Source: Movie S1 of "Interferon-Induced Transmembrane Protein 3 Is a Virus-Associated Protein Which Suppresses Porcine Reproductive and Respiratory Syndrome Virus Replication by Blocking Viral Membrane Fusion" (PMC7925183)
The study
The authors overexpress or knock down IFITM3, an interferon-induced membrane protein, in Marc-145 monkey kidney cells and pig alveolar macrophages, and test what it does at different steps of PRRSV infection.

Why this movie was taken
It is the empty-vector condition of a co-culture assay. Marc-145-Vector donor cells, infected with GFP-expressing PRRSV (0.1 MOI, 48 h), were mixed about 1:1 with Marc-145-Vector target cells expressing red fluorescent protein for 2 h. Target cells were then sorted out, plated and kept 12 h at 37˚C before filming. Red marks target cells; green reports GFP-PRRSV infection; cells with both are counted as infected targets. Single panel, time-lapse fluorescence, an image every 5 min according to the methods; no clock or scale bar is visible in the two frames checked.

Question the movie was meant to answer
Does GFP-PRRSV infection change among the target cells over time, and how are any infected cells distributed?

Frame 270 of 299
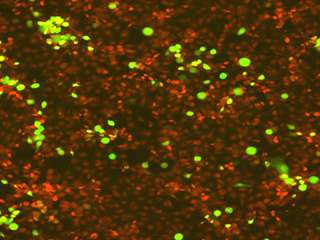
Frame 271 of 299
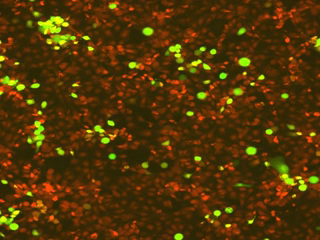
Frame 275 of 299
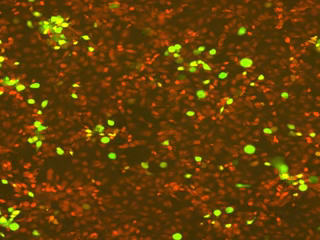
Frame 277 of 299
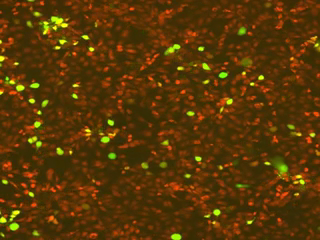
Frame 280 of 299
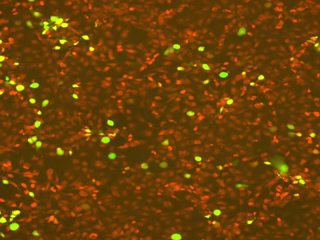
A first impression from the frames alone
Cell state before the burst seems to predict who is lost: swollen or blurred cells go, condensed ones stay. Seen: before the burst the lower part of the upper focus and the left-edge group contain smooth, blurred GFP masses (frames 247 to 273), and several isolated cells are very large and round. Many of these dim or vanish by frame 277. Small, sharp, angular bodies, including both remnants of the isolated pair, keep their signal to frame 299. Some medium round cells also survive, so the rule is not absolute. Inference: swollen cells may have weakened membranes, whereas condensed bodies may hold their fluorescent protein in a compact or immobile state. Loss of blurred masses could also mean detachment, which the notes ranked lower.

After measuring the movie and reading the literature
Sudden disturbance near film's end removes larger infected cells
Within about 20 minutes near the end of one film, 13 of 44 isolated virus-infected cells lost their fluorescence, mostly the largest ones (7 of 8 large against 6 of 36 smaller), at the same time as the whole dish was disturbed; why, and whether the cells burst or floated off, was not tested.

Two tests go against the first reader's account, and one cannot be run. Growth over the preceding 70 frames does not predict which cells vanish (AUC 0.57; 7 of 13 lost and 11 of 30 kept objects had grown), so swelling is not shown. Shape does not separate the groups, and blur does so only weakly and tangled with size. Membrane state needs a dye that this film lacks.

What is seen is narrower. Infected cells that had glowed steadily lose fluorescence together at frames 274-277: 32 of 102 GFP objects, or 27 if small movements are allowed, against at most one per comparison interval. Among 44 isolated bright objects 13 were lost, and size marks them: 7 of 8 above 60 px against 6 of 36 below, AUC 0.80. The cut-off was chosen afterwards, but half-maximum area and five segmentation thresholds give AUC 0.75-0.81. Large cells were infected earlier and no isolated cell on the left was lost; stratifying for both leaves one-sided p=0.025, a rank partial correlation p=0.051. In all 102 objects, crowded foci included, area adds nothing and time since infection does. I therefore claim the size effect for isolated cells only.

The setting was a disturbance of the whole field. Background rises evenly, starting two frames before the first loss, and the monolayer changes texture in the same minutes. I first read red-only cells as lost too; that count falls from 10 to 3 of 52 with a wider search, so it is not solid, and infected cells may be the more vulnerable. The cause of the disturbance is unknown.

How cells were lost is also inferred. Nine of 12 isolated cells caught midway dim as discs of similar size, which fits leakage; three do not, and six shift by more than 2 px, which fits detachment. Red goes with green, which fits both.

Movie S2 has no such event, and its scattered losses ignore size. The paper passages, Fig. 10 and the supplement report only viral spread. The nearest opened paper shows that swelling promotes membrane permeabilisation in uninfected fibroblasts; mixed death of PRRSV-infected MARC-145 cells is also known. What remains new is a size association in 44 cells during one accident. A membrane-impermeant dye with a timed, deliberate shock would decide between leakage, detachment and infection age.

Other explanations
(1) Detachment of large weakly held cells in a medium movement: about 0.3. For: half of the fading cells shift >2 px, 0/12 lost on the left, the monolayer is disturbed, GFP and RFP go together. Against: 9/12 keep their size while dimming, kept cells have median displacement 0 px (SD about 1).
(2) Infection age, with size only a marker: about 0.4 as a contributor, may coexist. For: onset beats area over all 102 objects. Against: in 44 isolated cells area holds within onset halves (0.80, 0.82) and in the stratified permutation (p=0.025).
(3) Synchronous virus-driven lysis: about 0.1. For: infected cells are lost more than red-only ones once movement is allowed (27/102 at +-3 px vs 3-10/52 at +-6 to +-2 px). Against: background changes first, monolayer changes throughout, absent from S2.
(4) Gain, focus or bleaching as the cause of loss: about 0.05. The background rise itself may be a light or medium change. Red-only cells dim generally to 0.65-0.75 without vanishing, but GFP retention is bimodal with unchanged neighbours.
(5) Compact immobile GFP protects survivors: about 0.1, untested; only small size, not shape, marks them.

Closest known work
Nearest opened: PMC10657445 (passages): cell swelling, including hypotonic shock, drives NINJ1 oligomerisation and NINJ1-dependent membrane permeabilisation in MEFs. Same idea: swollen cells become permeable. Differs: no virus, defined stimulus, dyes and knockouts. PMC1635561 (opened, passages): PRRSV clusters in MARC-145; infected cells may die by modified apoptosis or necrosis; no live size-dependent loss in those passages. PMC4911139 (opened, passages): late apoptosis in PRRSV-infected MARC-145, bulk assays. PMC5216131 (not opened, abstract): dying cells, including after vesicular stomatitis virus, go to secondary necrosis or fragment. What is left as new: only the size association in 44 isolated PRRSV-infected cells during one accidental event.

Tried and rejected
Pre-event growth as predictor (AUC 0.57). Roundness, eccentricity, solidity, raw edge contrast. Sharpness (weak, tied to size). Size setting the order of loss (rho 0.08, p=0.66). My own claim that uninfected red cells are clearly lost too (10/52 falls to 3/52 with a wider search); area does not predict among those (AUC 0.50). Constant-width fading for every cell (9/12 only). Logistic model: area with brightness, onset and position gives leave-one-out AUC 0.75 vs 0.78 for area alone in isolated cells, and 0.71 vs 0.72 without area in all objects. Rejected artefacts: bloom, drift and coherent flow, baseline loss, segmentation threshold.

